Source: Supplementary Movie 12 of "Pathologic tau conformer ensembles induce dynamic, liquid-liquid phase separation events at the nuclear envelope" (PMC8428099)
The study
The authors add brain extract from aged mice carrying human tau with the P301L mutation to cultured human cells that make fluorescent tau, and follow what the cells' own tau does.

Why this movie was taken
It is one of several live recordings of seeded reporter cells, here the full-length tau line. The cells are HEK293-derived and make, on doxycycline induction, GFP fused to human 0N4R tau with P301L. They were seeded with S1 brain fraction containing pathogenic tau from TgTauP301L mice with neurological signs; the methods say live imaging was done 6 days after seeding. Single grey-scale panel, laser scanning confocal: brightness reports GFP-tau. No separate marker for nucleus or membrane is mentioned. One frame every 10 min for 16 h; the printed clock (hours:minutes) runs from 00:00 to 16:00. Scale bar 10 µm. The caption does not say whether frames are single planes or projections.

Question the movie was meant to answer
How does the GFP-tau signal in a seeded cell behave over hours, in its distribution, shape, number and size?

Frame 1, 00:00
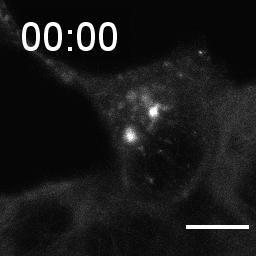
Tau normally binds along microtubules and exchanges quickly with a soluble pool. The P301L change weakens that binding and makes the protein more prone to aggregate. In work on other tau reporter cells, misfolded tau that enters the cell acts as a template: soluble tau adds to it and takes on its fold, while chaperones, proteasomes and autophagy can break up or remove the product. Here the mouse seed carries no GFP, so every bright deposit contains the cell's own GFP-tau, and the movie asks whether such deposits grow, divide, merge or vanish.

Six days after seeding, the central cell already holds aggregated tau. Two compact deposits, each roughly 2 µm across, sit in the cytoplasm beside a dark oval that is probably the nucleus, largely excluding GFP-tau. Fainter clumps cluster near them, and small puncta lie near the cell margin and over the nuclear area, where they could be inside the nucleus or in cytoplasm above or below it. A long process carries dim, uneven signal. Neighbouring cells keep their tau diffuse around dark nuclei, with no comparable deposits in view. The central cell's remaining cytoplasm looks no brighter than theirs, so its deposits may have drawn on the soluble pool, though expression varies between cells.

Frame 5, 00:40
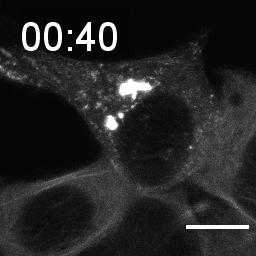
The central cell's tau now shows as one large, lobed aggregate beside the nucleus, mostly because its deposits have come into focus rather than grown. The upper deposit's bright core widens from under 2 µm to about 4 µm in the first 20 minutes, then takes on an irregular, branched outline over 5 µm wide by 00:30 and changes little afterward. Dim, blurred material already spread about 5 µm around that core at 00:00, and over the same 30 minutes the lower deposit's bright core swells too, from 1.6 to 2.5 µm, while a neighbour's cytoplasm brightens by nearly half. Most of the body was therefore probably already there. Some packing of neighbouring clumps, perhaps by motor transport along microtubules toward the centrosome, remains possible.

Beside the lower deposit, a ragged strand along the nuclear edge resolves into separate beads, again as the cell sharpens, though local condensation or fragmentation could contribute. More small puncta are visible through the cytoplasm and process, while the nucleus holds only faint specks. Neighbours keep diffuse tau with fine streaks, probably microtubule-bound. The central cell's background now looks dimmer than theirs, strengthening the case that aggregation has depleted its soluble tau.

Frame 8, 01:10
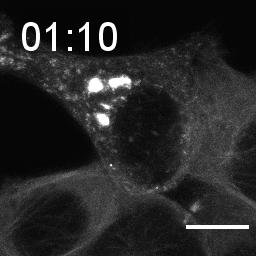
The large tau aggregate comes apart into two pieces. Its ragged outline smooths into a rod by 00:50, a waist forms by 01:00, and by 01:10 a gap of roughly 1 µm separates a rounded piece just over 2 µm wide from a rod about 3.5 µm long. Together they span about what the parent did, which fits division better than new growth, although saturated signal hides their true tau content.

The rounded piece travels farther toward the long process than the nucleus or lower deposit shifts, so motors or cytoskeletal strain probably pulled apart a weak junction. Such easy parting suggests loosely bundled clumps rather than one fused mass, qualifying my earlier "one aggregate". Chaperone-driven severing is possible, as is a bridge now out of focus.

The lower deposit stays near 2 µm, while its neighbouring bead stretches into a short rod, perhaps by reorientation. Neighbours keep tau diffuse and streaked, showing no spread of aggregation. A pair of short, bright bars in line between two of them, clearest at 01:00, is probably tau on the microtubules of an intercellular bridge left by a recent division, not a deposit.

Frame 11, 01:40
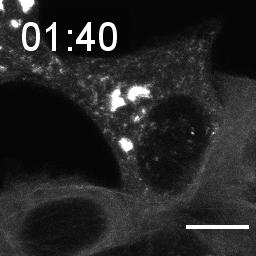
The two tau pieces made by the division remain next to each other and keep changing shape, so the split looks incomplete or reversible. The rounded piece becomes angular by 01:20. By 01:30 it has grown pointed arms, one nearly touching the rod through thin strands; by 01:40 a gap of about 0.5 µm is back. My earlier "division" therefore needs softening: a thin or out-of-focus link may have persisted. Pliable bundles tugged by cytoskeletal forces would explain this better than new tau adding on, although tilt through the focal plane could also alter their outlines.

The lower deposit keeps its 2 µm compact form but moves away from the upper pair, from under 6 to nearly 8 µm. The short rod beside it ends up nearer that pair as two beads, perhaps from rearrangement or fragmentation.

As the cells shift across the field, further large deposits come into view along the process. They probably existed already, in this cell or an adjoining seeded one. Neighbours seen throughout keep their tau mostly diffuse.

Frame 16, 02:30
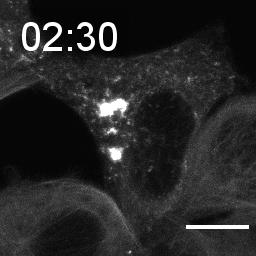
The two tau pieces rejoin, so their separation was reversible. They touch along a narrow seam by 01:50 and form one continuous body by 02:00; their combined span then shrinks from about 6 µm to just under 5 µm as the body packs into a notched, lobed mass. This compaction fits reassembly of existing material better than growth. The surviving notch suggests that aggregates have stuck together, whereas liquid droplets would tend to round up, though saturated signal could hide a boundary inside.

The nucleus turns upright while the deposits swing along its flank in the same sense, so cytoskeletal forces on the nucleus and surrounding cytoplasm probably bring the pieces together. The smaller tau clump moves into line between the large deposits and shortens, perhaps by compaction, loss of material or tilt. The lower deposit remains near 2 µm.

The process's large deposits leave the field, which does not show clearance. Neighbours retain streaky tau, probably microtubule-bound, without comparable deposits.

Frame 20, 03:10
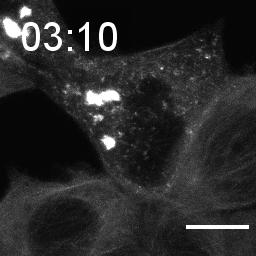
The rejoined tau body now behaves as two lobes held by a deformable bridge. Its span stays near 4.5 µm until 02:40, stretches to just over 6 µm at 02:50 as the bridge thins, then shortens to about 5.3 µm as the bridge thickens again. This link survives the pull that earlier appeared to open a gap, so the lobes may be better stuck together; rotation into the focal plane could also change the span.

The lower deposit stays near 2 µm and roughly 7 µm from the pair, and all three shift with the nucleus, so the surrounding cytoplasm probably carries them. The small tau clump between them compacts, then becomes dimmer and looser by 03:10, from partial dispersal or defocus.

Large deposits near the process return to view, confirming that they had not been cleared. At 03:10 the nucleus looks indented on the side away from the aggregates, with puncta at the notch, perhaps a fold or overlying cytoplasm. Neighbours keep their tau diffuse and streaky.

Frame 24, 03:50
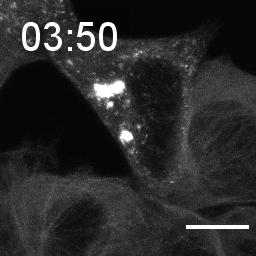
The two-lobed tau body keeps flexing about its junction without separating. It packs tightly at 03:20, opens to about 6 µm at 03:30, keeps a V-shaped notch at 03:40, then closes to about 5 µm by 03:50. These reversals fit adhesive bundles folded by cytoskeletal strain or rotation better than tau addition. The lower deposit stays near 2 µm, with its distance from the pair fluctuating between 7 and 8 µm.

The small intermediate clump becomes compact and bright again, making lasting dispersal at 03:10 unlikely; defocus or brief loosening explains that dimming better.

The nucleus becomes narrower and loses its indentation as cytoplasm on its far side thins along the neighbouring cell. Crowding may be reshaping it. Fewer specks remain over the nucleus, suggesting that some lay in cytoplasm above or below it, although a focus change could contribute. The process's large deposits pass out of the field by 03:40, while neighbours retain streaky, non-aggregated tau.

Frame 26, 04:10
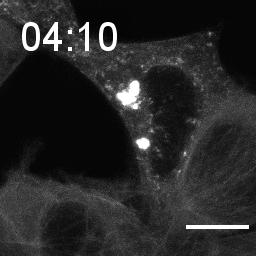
The small intermediate tau clump joins the edge of the two-lobed body, so the cell is again gathering existing aggregates. A gap of somewhat under 1 µm at 03:50 narrows to near contact by 04:00, and the clump abuts the lower lobe at 04:10. The clump stays almost 6 µm from the lower deposit while the body swings and folds from a bar into a V. The body's turning therefore seems to close the gap more than directed travel by the clump does. Sticky surfaces could now hold them together, but overlap in depth could look the same, and earlier contacts have come apart.

The two main lobes remain linked, and the lower deposit stays near 2 µm across and about 8 µm from them, with no clear sign of growth. The nucleus broadens and rounds at its upper end while the cell's free margin bows inward; a changing balance of tension and crowding probably turns the nearby aggregates too. Neighbours still hold streaky, non-aggregated tau.

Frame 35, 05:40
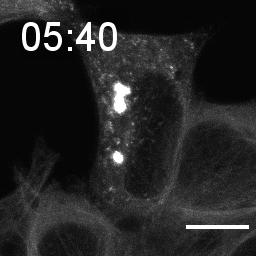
The small intermediate tau clump probably stays with the two-lobed body. From 04:20 it no longer shows as a separate piece, and none reappears beside the body by 05:40, strengthening the contact seen at 04:10. Saturation or overlap in depth could still hide it. The combined body straightens into a bar of about 5.5 µm by 04:40, refolds by 05:00, and ends near 5 µm, so packing and rotation explain its outline without requiring growth.

The lower deposit stays near 2 µm while its distance from the body climbs from 8 to about 10.5 µm by 04:40, as the nucleus elongates, then fluctuates between 9 and 10 µm. Cell stretching probably draws the deposits apart. Gathering therefore seems local rather than a steady pull of all aggregates to one site.

The cell's free margin straightens and its cytoplasm widens around the lower deposit. Small puncta there shift without clearly joining it. A neighbour extends thin protrusions, yet neighbours' tau remains without comparable deposits.

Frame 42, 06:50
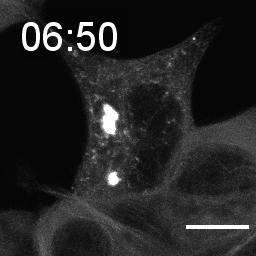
The cell keeps its two main tau deposits separate and near constant size while it reshapes around them. The two-lobed body flexes but stays continuous at roughly 5 µm long, its waist becoming shallower by 06:50, and the small clump that joined it never re-emerges. More than two hours without its return strengthens the case for lasting adhesion, though saturation would still hide slow tau exchange or addition inside.

The lower deposit becomes angular and slightly larger around 06:30, then rounds back to about 2 µm, so tilt or a brief contact with nearby puncta explains this better than growth. Its distance from the body falls from 9.5 to about 8 µm by 06:30 and recovers by 06:50, consistent with cytoplasmic strain moving both.

The cell extends a pointed corner while the margin beside it bows inward, and its nucleus becomes shorter, suggesting redistributed tension. Faint puncta between the deposits keep rearranging without building a third large one. Neighbours' tau remains non-aggregated.

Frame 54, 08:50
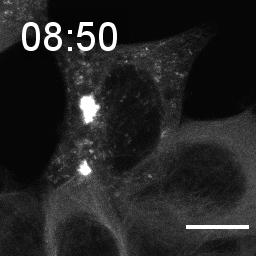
The two main tau deposits persist as separate bodies while the larger one folds and packs. Its bar opens into a hook with short arms by 07:30, straightens to about 5 µm at 07:50, curls into a comma by 08:10, then closes into a stubbier lobed mass of about 4.5 by 3 µm. Losing length while gaining width fits bending of bundles that stay stuck together, or rotation, better than tau loss or growth.

The lower deposit alternates between round and angular at roughly 2 µm. Its distance from the larger body falls from 9.5 to about 7 µm by 08:00, then jumps to nearly 11 µm by 08:20 and ends near 9.5 µm, so the two are again not drawn steadily together.

Gaps open between the cell and the neighbour below from 07:30, and that neighbour retracts its spiky protrusions before pressing back against the cell by 08:50. Although the lower deposit now lies near this contact, no comparable deposit appears in the neighbour. Large deposits re-enter view above at 07:50–08:10 in brighter, punctate cytoplasm, probably belonging to a second seeded cell.

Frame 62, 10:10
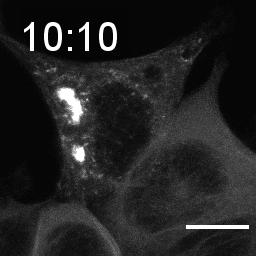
The larger tau body unfolds again. The compact mass opens into a crescent by 09:20, folds back into a hook by 09:40, then extends to about 6.5 µm by 10:10, among its longest spans yet, and narrows as it does so. That trade of width for length favours unbending of linked bundles, or rotation, over tau addition. Dimmer ragged material lines the inside of the curve, probably looser tau clumps or parts of the body lying out of focus.

The lower deposit swings under the nucleus by 09:40, about 10 µm from the body, then returns within 20 minutes to about 7 µm. It ends slightly elongated but still separate, so even this quick approach brings no merger.

The cell meanwhile draws out two upper corners and loses the neighbour's pointed contact below, while another neighbour pushes a protrusion up along its side. These shape changes probably shift cytoplasmic tension and carry the deposits. A dark, round, tau-excluding spot near one corner may be a vacuole. Neighbours still show only diffuse or streaky tau.

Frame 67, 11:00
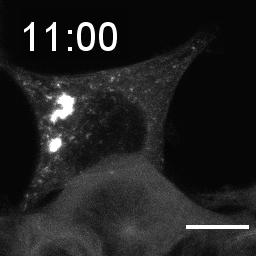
The neighbour below gathers itself into a dome under the seeded cell, probably entering mitosis, and the seeded cell's nucleus and tau deposits shift with it. The neighbour withdraws its side protrusion by 10:20 and domes upward from 10:40. By 11:00 its dark nucleus has blurred as GFP-tau fills it, and a bright spot has sharpened beside it, probably tau on microtubules at a forming spindle pole. The seeded cell's nucleus tips over from upright, its height falling from about 15 to under 13 µm while its long axis stays near 15 µm, so turning explains this better than flattening. The cell also draws out its lower corner.

The larger tau body shortens by 10:30, then swings its lower arm toward the free margin, forming a notched hook about 5 µm long. It again widens as it shortens, so bending or rotation remains likelier than tau loss. The lower deposit stays near 2 µm, but its centre moves from nearly 8 to about 6 µm from the body's, mostly between 10:40 and 10:50, as the nucleus tips. A clear gap remains, so the neighbour's push may bring them closer without joining them.

A few puncta appear over the neighbour's upper region. Overlapping cytoplasm of the seeded cell could explain them, so they do not establish spread. The possible vacuole fades by 10:40, through closure or defocus.

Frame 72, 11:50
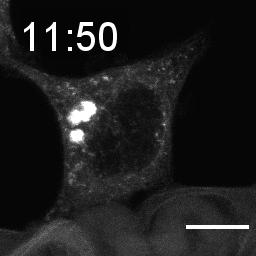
The neighbour below divides while the seeded cell carries its two main tau deposits closer than at any recent point without joining them. By 11:10 the neighbour's GFP-tau fills the whole rounded cell with no dark nucleus, as expected once the nuclear envelope has broken down. A brighter central zone at 11:20 is probably tau on the spindle, and by 11:50 a cleft splits the cell into two lobes. Neither lobe holds obvious deposits or puncta, while the seeded cell's uncovered cytoplasm does, supporting overlap over spread.

The seeded cell's two deposits go from about 6 to under 4 µm apart, centre to centre, mostly after 11:30, leaving a gap of just under 1 µm. This approach continues while the seeded cell's nucleus regains height, so the push of a rounding neighbour is at best a partial explanation. The nucleus now presses toward the inward-bowed free margin; the narrowing cytoplasm between them may crowd the deposits, although motor transport is also possible.

The larger body stays near 5 µm long as its hook closes around a notch. Its lower arm briefly shows a small dark core at 11:30, filled in by 11:40, consistent with loosely folded bundles trapping cytoplasm, or tilt through focus. The lower deposit flattens briefly, then rounds up near 2 µm, without clear growth.

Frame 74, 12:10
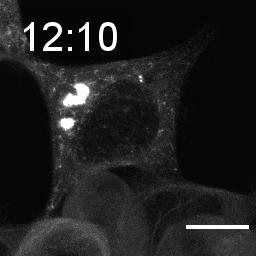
The two main tau deposits touch, or very nearly, and then part again, so close contact alone does not fuse them. By 12:00 the lower deposit has moved up until only a narrow waist or hairline gap separates it from the larger body, their centres about 3 µm apart. By 12:10 the body has moved away faster than the deposit follows, leaving a gap of about 2 µm. They may have been stacked in depth without adhering, or any adhesion was too weak to resist cytoplasmic movement. Faint material in the new gap could be a residual tether or nearby puncta.

The larger body stays near 5 µm long as its notch opens, again fitting bending or tilt; the lower deposit flattens slightly.

The neighbour completes its split into two rounded daughters. The one nearer the deposits domes upward by nearly 5 µm, lifting the seeded cell's lower margin and probably helping to shift its deposits. Neither daughter shows aggregated tau in view. A paired punctum appears near the upper nuclear edge, possibly the single elongated one seen nearby at 12:00, so splitting or reorientation is plausible but unproven.

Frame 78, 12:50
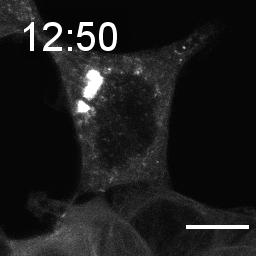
The cell again draws its two main tau deposits together, this time gradually as it narrows around them. The gap falls from about 2 µm to little more than 0.5 µm by 12:50, while the cell's middle narrows from about 19 to 15 µm and its nucleus becomes taller and slimmer. Sideways squeezing probably crowds both deposits into the thin cytoplasm beside the nucleus, although motor transport could contribute. A boundary remains, so this is renewed proximity, not fusion.

The larger body swings upright and its notch largely closes by 12:40, with its length still near 5 µm, again consistent with bending or tilt. The lower deposit, still near 2 µm, is briefly dented at 12:20 and triangular by 12:50, with dimmer granular tau beside it; it too may be a deformable cluster of smaller clumps.

The cell's lower tail thins to a thread. Several puncta appear in the upper process by 12:50, but they cannot be matched reliably to the earlier pair, leaving its possible splitting unresolved. Neighbours' tau remains non-aggregated.

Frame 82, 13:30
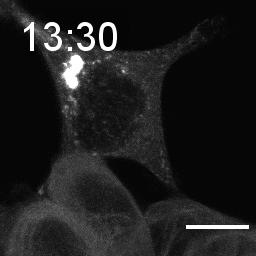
The cell now brings its two main tau deposits into one continuous body. The gap first reopens to about 1 µm at 13:00, but by 13:10 a narrow waist bridges it. The waist persists at 13:20, then becomes hard to distinguish as the body folds into an S by 13:30. Their combined span falls from about 7.5 to 5.5 µm, so joining and packing of existing tau explain the change better than growth. Unlike the brief near-contact at 12:00, this union lasts at least 20 minutes, perhaps because sticky surfaces now meet more broadly; saturation or overlap in depth could still hide a boundary.

Joining precedes most of the nuclear shortening, which comes after 13:20 as one neighbour domes against the cell's base while another peels away. That push may aid the later folding but did not start the union. Dim granular tau remains along the nuclear edge below the joined body, so gathering is incomplete. Neighbours stay non-aggregated.

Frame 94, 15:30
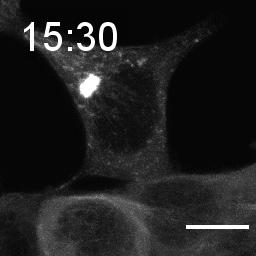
The cell keeps its joined tau body in one piece and packs it into a compact block. At 13:50 the body is an extended bar of about 6 µm, and by 14:10 it has bent into a C open toward the free margin. It then shortens to about 5 µm by 14:30 and 4 µm by 15:30, with its notch and lobes gone. No second deposit reappears, so the union has lasted over two hours, far longer than the near-contact at 12:00, which favours firm adhesion. The outline shrinks in area as well, so clumps may be stacking in depth or the body turning end-on; some tau loss is possible, but saturation hides the total.

The granular tau below it thins by 14:30, perhaps by joining the body, dispersing or leaving focus, while faint puncta persist near the upper nuclear edge. A neighbour overlaps the cell's base at 13:50, then retreats, and a gap opens by 15:30. The body survives this disturbance intact. From 13:40 to 14:00 two short, bright bars lie end to end among the neighbours, probably tau packed on microtubules of the bridge left by the earlier division rather than an aggregate. They are gone by 14:20, and neighbours still show no lasting deposits.

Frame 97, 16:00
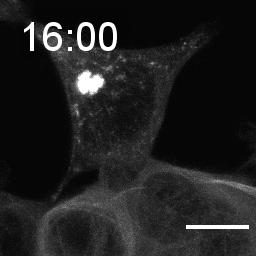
The cell's joined tau body unpacks into visible lobes again, so its clumps have stuck together without blending into one smooth mass. The compact block, about 4 by 2.3 µm, broadens by 15:40, shows a notch at 15:50 and ends as a cluster of lobes about 4.5 by 4 µm. Regaining area this quickly makes the tau loss I allowed at 15:30 unlikely; the body was probably turned end-on or stacked in depth. Growth in 30 minutes is a weaker explanation.

Puncta line the free margin below the body, but some were there at 15:40, so they need not be fragments. A neighbour presses under the cell's base by 16:00, yet the body stays whole. Neighbours keep streaky, probably microtubule-bound tau.

Over 16 hours, this cell's two main deposits became one, after separations that proved reversible. Clearance, spread and sustained growth were not evident, although saturation could hide slow tau addition.

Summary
Tau normally cycles between microtubules and a soluble pool. In seeded reporter cells, misfolded tau can template the cell's own tau into aggregates, though this conversion precedes the movie. At 00:00 the seeded cell already holds two compact GFP-tau deposits beside its nucleus, plus smaller clumps. The upper deposit appears to expand by 00:30, mostly because it comes into focus. It parts by 01:10, rejoins by 02:00, and from then on flexes as a linked, lobed body. A small clump meets it at 04:10 and is not seen separately after that. The lower deposit stays near 2 µm across while its distance from the body varies, peaking near 11 µm at 04:40 and 08:20. The two nearly touch at 12:00, part at 12:10, then join by 13:10 and stay together through 16:00. Changes in cell shape and neighbour contact probably move the deposits, with motor transport possible. The seeded cell does not divide, but a neighbour does, its tau filling the whole cell from 11:10 before a cleft forms at 11:50. Neighbours keep diffuse or streaky tau.

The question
The movie answers partly. Large GFP-tau aggregates persist beside the nucleus for 16 hours while repeatedly changing shape and position. Their number changes reversibly: the upper deposit divides and rejoins (01:10–02:00), then the two main deposits become one (13:10–16:00). The lobed body at 03:10, the separate deposits at 06:50 and 12:10, and the single cluster at 16:00 show this best. Small puncta rearrange throughout, but most cannot be tracked. Size is less certain: the early enlargement coincides with sharper focus, and from 00:30 until the deposits join, their combined outline stays near 10–12.5 µm² without a steady rise. The dip to about 7 µm² at 15:30 reverses within 30 minutes, fitting folding or rotation. Saturation hides tau content, and one cell cannot show how typical this is.

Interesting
First, the joined tau body keeps notches and lobes, and unpacks between 15:30 and 16:00. Solid clumps may adhere without blending. I am moderately sure; FRAP of single lobes, unsaturated volume imaging and correlative electron microscopy could test this.

Second, the deposits often shift as the nucleus and cell change shape, including while a neighbour rounds up and divides against the cell, yet the final joining precedes most of the nuclear shortening. Cell mechanics may help decide when aggregates meet. I am moderately sure of the association but not the cause. Nuclear, microtubule and centrosome markers, with nocodazole, dynein inhibition or reduced contractility, could separate passive carrying from transport.

Third, the seeded cell's cytoplasm is granular and often dimmer, while neighbours show fine streaks and gain no lasting deposits despite contact. The dividing neighbour's tau spreads through the mitotic cell, and paired bars among the neighbours at 13:40–14:00 probably mark its division bridge, as in unseeded cells of the same study, so its tau still seems free to move and bind microtubules. Aggregation may deplete microtubule-bound tau in the seeded cell, and spread may be slow. I have low confidence, since expression varies. A tubulin label with an expression control would test depletion; differently tagged, unseeded co-cultured cells would test spread.

